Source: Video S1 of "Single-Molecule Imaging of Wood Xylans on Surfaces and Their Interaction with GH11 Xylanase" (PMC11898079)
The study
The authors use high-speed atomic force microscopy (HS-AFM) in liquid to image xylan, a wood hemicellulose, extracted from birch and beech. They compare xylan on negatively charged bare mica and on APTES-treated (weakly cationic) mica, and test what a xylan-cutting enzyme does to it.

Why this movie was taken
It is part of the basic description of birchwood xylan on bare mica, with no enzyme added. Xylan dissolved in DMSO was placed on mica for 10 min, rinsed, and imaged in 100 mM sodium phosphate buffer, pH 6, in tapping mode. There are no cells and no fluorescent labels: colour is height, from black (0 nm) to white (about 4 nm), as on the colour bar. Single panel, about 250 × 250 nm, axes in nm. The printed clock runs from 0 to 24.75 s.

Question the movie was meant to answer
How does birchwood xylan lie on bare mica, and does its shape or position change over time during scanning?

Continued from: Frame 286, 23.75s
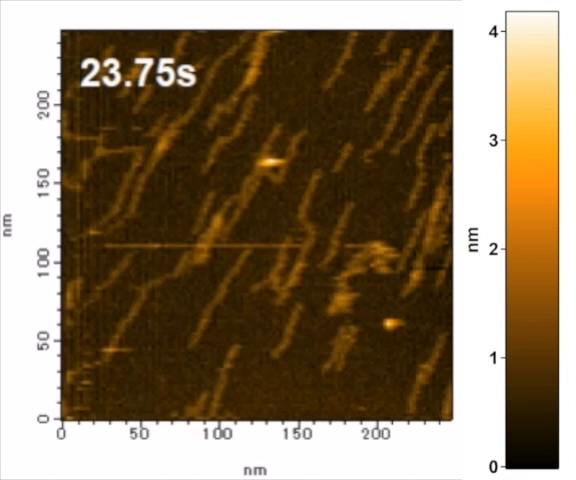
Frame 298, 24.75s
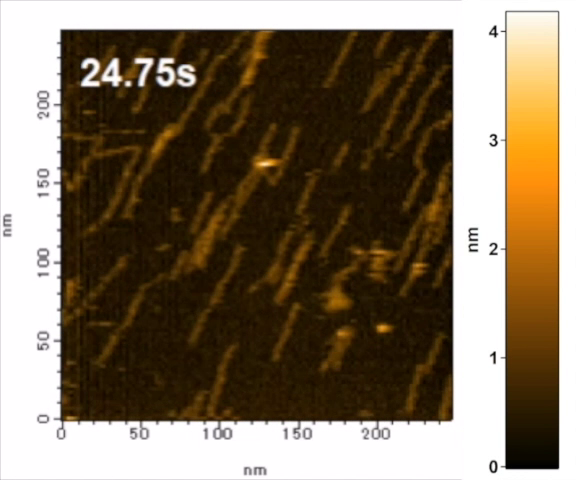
Xylan chain ends at the centre keep exchanging partners, so the elbow contact was only one of several short-lived arrangements. The upper strand separates from the parallel pair at 24 s, while the pair's upper ends bridge to each other. At 24.25 s the upper strand forks toward both members, and at 24.5 s the elbow to the right-hand member returns. By 24.75 s that link is gone, and the strand's patchy lower end points toward the left-hand member. Such rapid, reversible switching favours separate chains with mobile ends over one continuous chain.

The left diagonal segment becomes continuous again, another reversible contact. The lower-right aggregate's upper patch breaks into streaks, and the small compact lump moves up to about 10 nm back and forth, so it jiggles rather than creeps.

The 4 nm lump and most backbones hold to the end. On bare mica, birch xylan therefore lies mostly as extended, aligned chains, probably held by many weak contacts. Mobility is concentrated in ends, loops and aggregates, with only occasional steps of a bend or a whole strand; tip contact may contribute to that motion.

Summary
Birch xylan binds bare mica as extended chains or thin bundles, about 0.4 to 0.9 nm high, mostly in one steep direction. Many weak contacts along each chain probably hold the backbone, while ends, bends, loops and aggregates repeatedly let go and re-bind.

At 0 s the strands are already aligned. From 1 to 8 s backbones stay put while ends and junctions exchange contacts, often returning to earlier sites; a left-edge cross-link leaves its first site by 0.5 s and is back near it from 4.75 s, and a lower-right strand loses about 65 nm between 4.75 and 5 s. A V-shaped bend at the top steps about 9 nm near 2 s and about 10 nm between 8.5 and 8.75 s, and stays there. A short segment appears on open mica at 10 s and aligns by 10.5 s. Between 18 and 18.25 s a whole strand below the zigzag shifts sideways by about 12 to 19 nm. Window moves within the scans at 14 to 14.25, 15.75, 18.5 and 22.25 s shift the whole pattern and reveal more strands aligned the same way. Loose masses clear between 17.5 and 21.75 s, and chain ends keep switching partners from 23.5 to 24.75 s. The 4 nm lump, about 3.3 nm above the mica, persists among its neighbours after the window moves.

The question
The movie answers clearly how this xylan lies: as separate, flat, extended, mostly parallel strands, with occasional sharp bends and a few aggregates (0, 4 and 12 s, and new areas at 18 and 24.75 s). It also shows that most strands keep their shape and relative position, while ends, bends and loosely bound parts change within fractions of a second (8.5 to 8.75 s, 10 to 10.5 s, 23.5 to 24.75 s). Whole-strand changes are rare but occur (4.75 to 5 s, 18 to 18.25 s). Common shifts of the pattern are drift or window movement. The cause of the local changes is only partly answered, because thermal motion and tip pushing cannot be separated. Single chains and thin bundles also remain hard to distinguish.

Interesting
1. Xylan favours one direction, and the zigzag turns through sharp corners between limbs roughly 60° apart. This suggests lattice guidance (moderately sure), but a hexagonal lattice alone should offer three directions, as amyloid fibrils grown on mica show (PMC11476711), so rinsing flow may have selected one. In the companion movie of beech xylan on bare mica the strands also share one direction, but a shallow one, so the steep angle is not imposed by the scan. Test: resolve the mica lattice beside the chains, then vary rinse direction and scan angle separately.

2. The upper-left tail and the left-edge cross-link return to the same sites, and the zigzag's first descending limb is lost or reduced at 3.5, 16, 16.5 and 17.25 s, then returns. Chains may hop between preferred contacts, and the zigzag may be two touching chains (moderately sure). Test: measure dwell times at different tapping forces, frame rates and salt concentrations.

3. Some aggregates disappear, spread or move tens of nanometres, while the 4 nm lump persists. They may differ in chain packing, or in bound lignin or other impurities (low confidence). Test: compare fractionated, lignin-depleted and glucuronic-acid-depleted xylan, and measure each aggregate's detachment force.

